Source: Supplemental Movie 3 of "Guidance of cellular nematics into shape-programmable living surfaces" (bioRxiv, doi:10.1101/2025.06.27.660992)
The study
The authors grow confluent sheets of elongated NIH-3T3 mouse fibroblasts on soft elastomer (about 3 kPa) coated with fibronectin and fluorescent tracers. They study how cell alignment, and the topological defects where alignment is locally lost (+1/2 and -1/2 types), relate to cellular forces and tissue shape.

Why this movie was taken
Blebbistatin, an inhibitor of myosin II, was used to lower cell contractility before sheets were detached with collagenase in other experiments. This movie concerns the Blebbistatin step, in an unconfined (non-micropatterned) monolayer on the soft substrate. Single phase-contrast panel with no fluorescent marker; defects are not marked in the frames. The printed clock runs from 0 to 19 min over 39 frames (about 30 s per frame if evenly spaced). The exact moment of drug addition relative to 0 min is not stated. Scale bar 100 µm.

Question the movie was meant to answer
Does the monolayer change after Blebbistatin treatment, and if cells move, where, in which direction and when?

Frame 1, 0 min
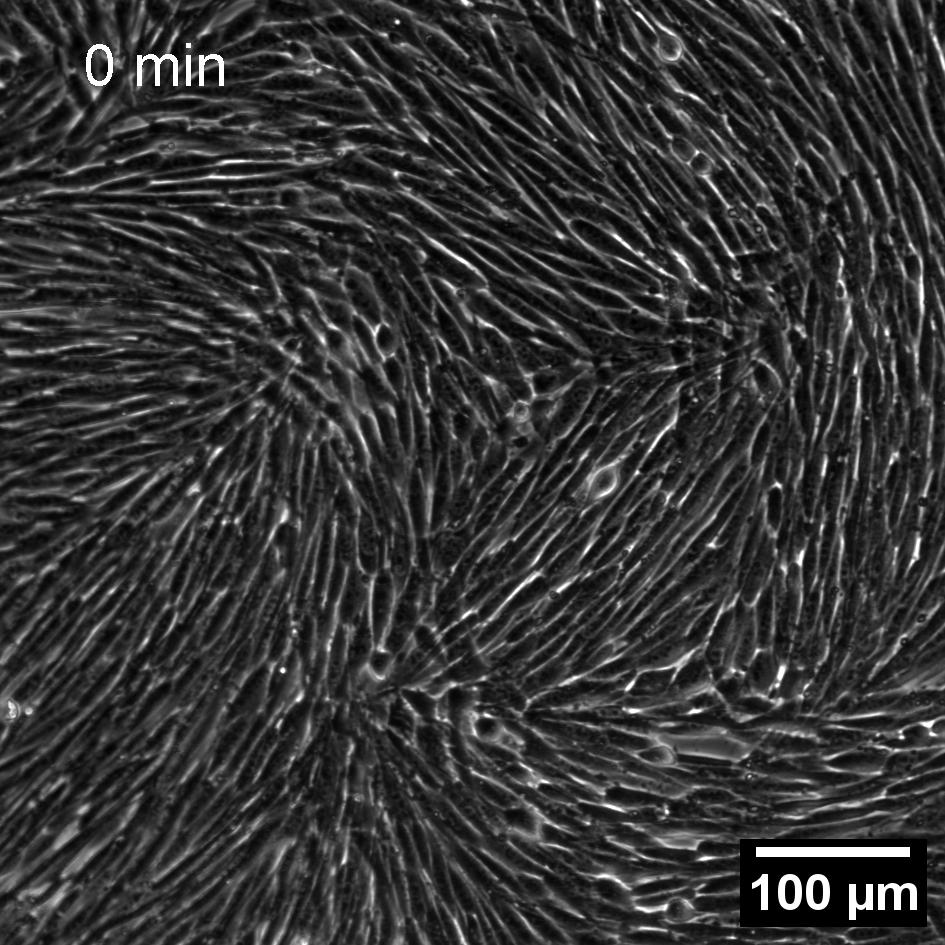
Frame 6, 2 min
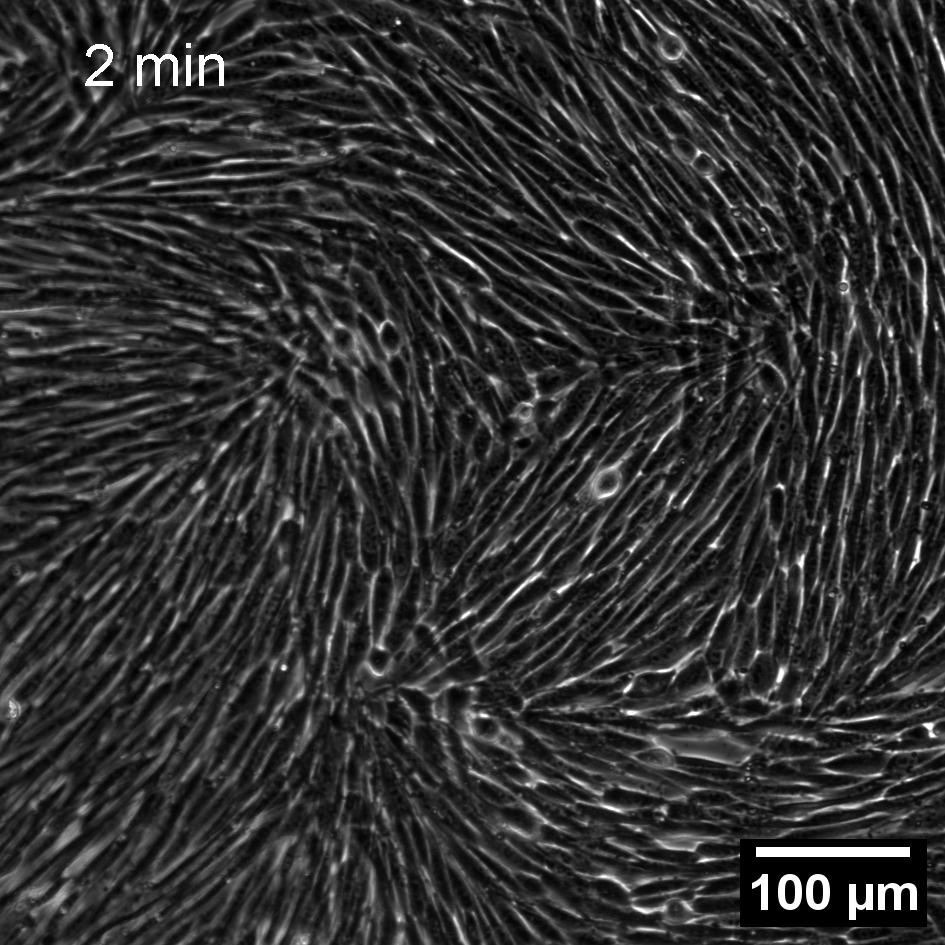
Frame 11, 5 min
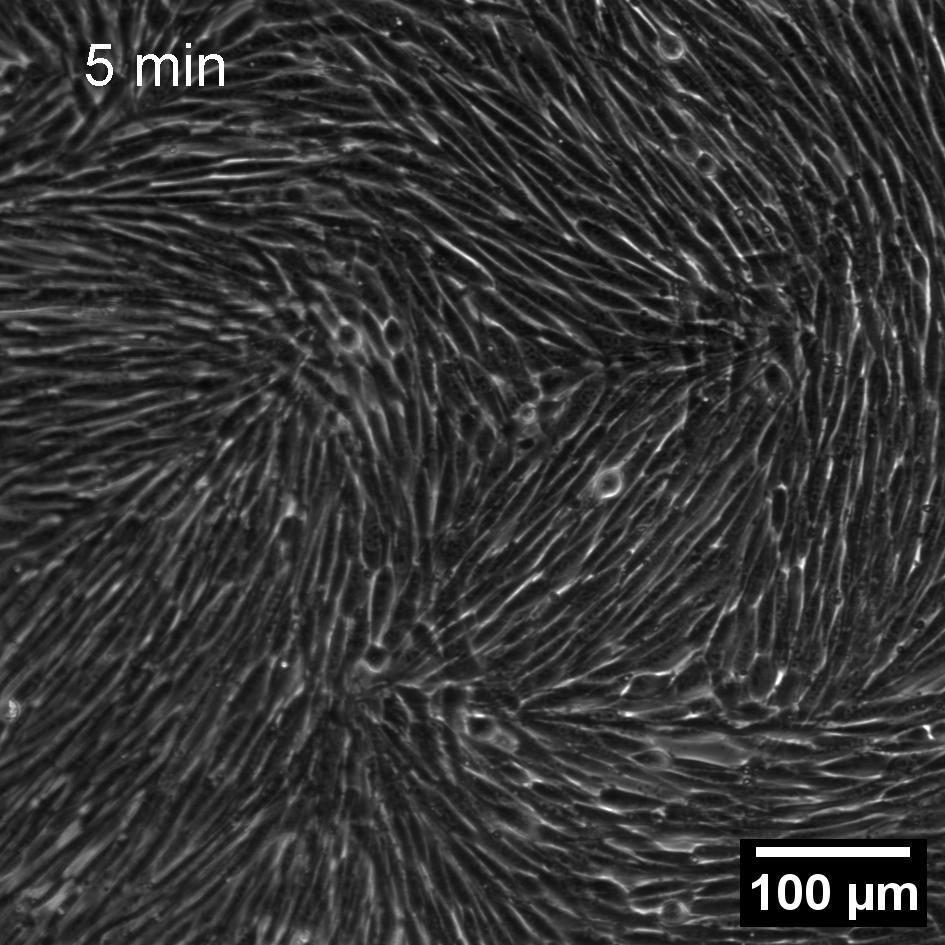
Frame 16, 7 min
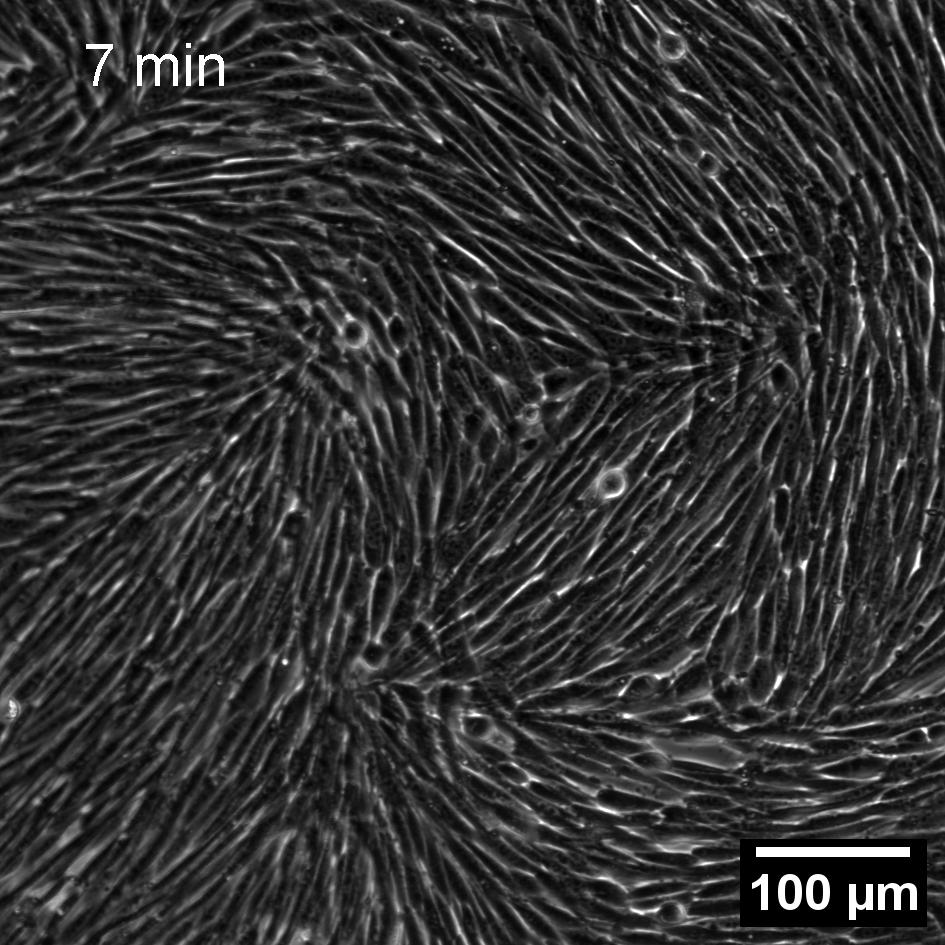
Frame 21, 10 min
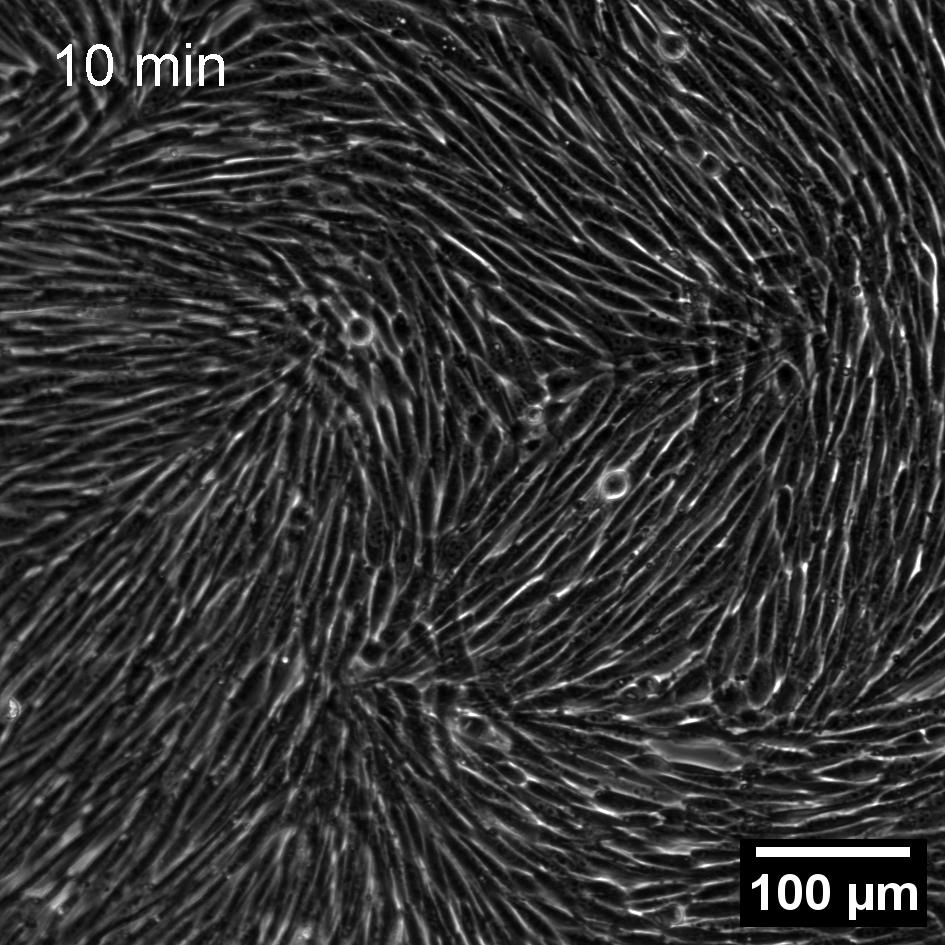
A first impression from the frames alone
Head-ward core motion could include a switch toward extensile activity, beyond passive gel recoil. Seen: all three cores move toward their heads, fairly steadily for about 10 min, and still creep at 19 min. Established: in active nematic theory, net extensile stress propels +1/2 defects head-first and contractile stress tail-first. Inference: recoil of a gel strained by contraction predicts the same head-ward sign, so direction alone does not separate recoil from a change in the sign of active stress once myosin II is weakened. The slowing favours recoil, but the end point was not recorded. This is a hypothesis, less likely than recoil.

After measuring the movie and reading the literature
Blebbistatin-treated fibroblast sheet recoils; no extensile switch needed
After the muscle-motor inhibitor Blebbistatin, cells around comet-shaped alignment defects glide head-first for at least 19 minutes, which is best explained by the strained gel underneath springing back and not by the cells starting to push instead of pull.

What could not be tested comes first: Movie 3 has no tracers, no pre-drug baseline, no cell-free reference and no rigid-substrate partner, so the cause in this field is inferred.

The first reader saw comet-like cores move head-first after Blebbistatin and asked whether weakened myosin II might turn the sheet from contractile to extensile, beyond recoil of the gel.

The motion is real but uneven. All 3 of 3 accepted cores have a head-ward component, but only two follow their head axes closely: 29 and 25.5 µm in 19 min, within 1-12 and 9-31 degrees. The lower core is 36-68 degrees off, and one fine-scale fit gives it the opposite sign. Speed holds for 9-10 min, then about halves without stopping. Drift cannot make a field that differs by region.

The displacement has the shape expected when a contractile nematic lets go: correlation 0.91 with the negative divergence of the alignment tensor, at most 0.48 in 80 controls. As the reader said, extensile stress has the same sign, so this cannot decide.

Release of the sheet can. In Movie 4, the one other Blebbistatin movie measured, the pattern is head-ward at first (correlation 0.83). When collagenase frees the sheet it flips to -0.83, and the sheet shortens 0.85% then 2.6% per frame along its cells and widens across them. An extensile sheet should lengthen. Only one defect passed my filter there, so the whole-field values carry the weight. In untreated Movie 1, 1 of 8 cores goes head-ward and the correlation is -0.06.

An elastic-layer estimate gives about 500 Pa released at the clear cores, of the order of tractions plotted by the authors, though nearly twice their mean near +1/2 cores and sensitive to assumed stiffness and thickness.

The source paper reports the result. The Movie S3 caption attributes the motion to substrate relaxation. Fig S3 shows substrate and tissue moving head-ward alike, and traction falling from about 280 to 65 Pa without reversing. Single 3T3 fibroblasts also keep inward traction under Blebbistatin.

Against a simple account: Movie 3 is faster and longer than the averaged curve, tissue exceeds substrate in S3A at +1/2 cores, and the S3C axis reads hours, perhaps in error. A small slip of cells over gel is not excluded. A net extensile switch is contradicted by the averaged tractions and the one released sheet, though not tested in this field. I put recoil alone at about 90%.

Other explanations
1. Net extensile switch, about 2%. For: right sign of core motion; still moving at 19 min. Against: 1 of 1 released Blebbistatin sheet shortens along its cells; mean traction over 10 positions keeps its contractile sign (Fig S3C); fixed pattern and slowing. A brief local extensile phase in this very field is not directly excluded.
2. Recoil plus a minor cell advance over the gel, about 7%. For: S3A tissue exceeds substrate at +1/2 cores; Movie 3 outlasts and outpaces S3B; implied traction about twice the S3C mean. Against: the S3A maps come from different sets (20 and 10 positions); no such excess at -1/2; a single strong pair of defects may exceed the mean.
3. Drift, focus or ordinary cell migration, about 1%. Against: field differs by region and follows the defects; in Movie 1 only 1 of 8 cores goes head-ward, at 0.06-0.08 µm/min over 10 min steps against 0.4-0.8 here. Caution: the interval lengths differ.

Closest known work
Nearest, opened: source preprint 10.1101/2025.06.27.660992. Same cells, drug, motion and cause, with tracers and traction. Left as new: nothing of substance; my per-movie numbers only.
PMC11090405, passages read: Blebbistatin-treated single 3T3 fibroblasts keep inward traction, about 20-31% of control by stiffness; fits a residual contractile sign. Differs: no sheet, no defects.
PMC10019763, passages read: C2C12 sheets are contractile nematics with tail-first +1/2 cores; neural progenitors extensile. Differs: active flow over hours, no Blebbistatin recoil in the passages read.
PMC9929493, abstract opening only: theory for both signs.
PMC7611436, recalled on contractile-to-extensile monolayers, was not available; lead untested.

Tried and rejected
Rigid drift and focus change. Two detections on the scale-bar box. Linear motion against saturation. Recoil being far too small to explain 25-29 µm. Speeds for the two long steps in Movie 1 in a check (63->90, 93->120) used a wrong interval and are not used; their correlations (-0.17, -0.15) do not depend on it. A check returned nothing and was rerun lighter as a check. My first draft said the freed sheet shortens before I had measured it; a check now measures it. The paper's text arrived in the same block as the core time course, so later tests were not blind to the authors' explanation.

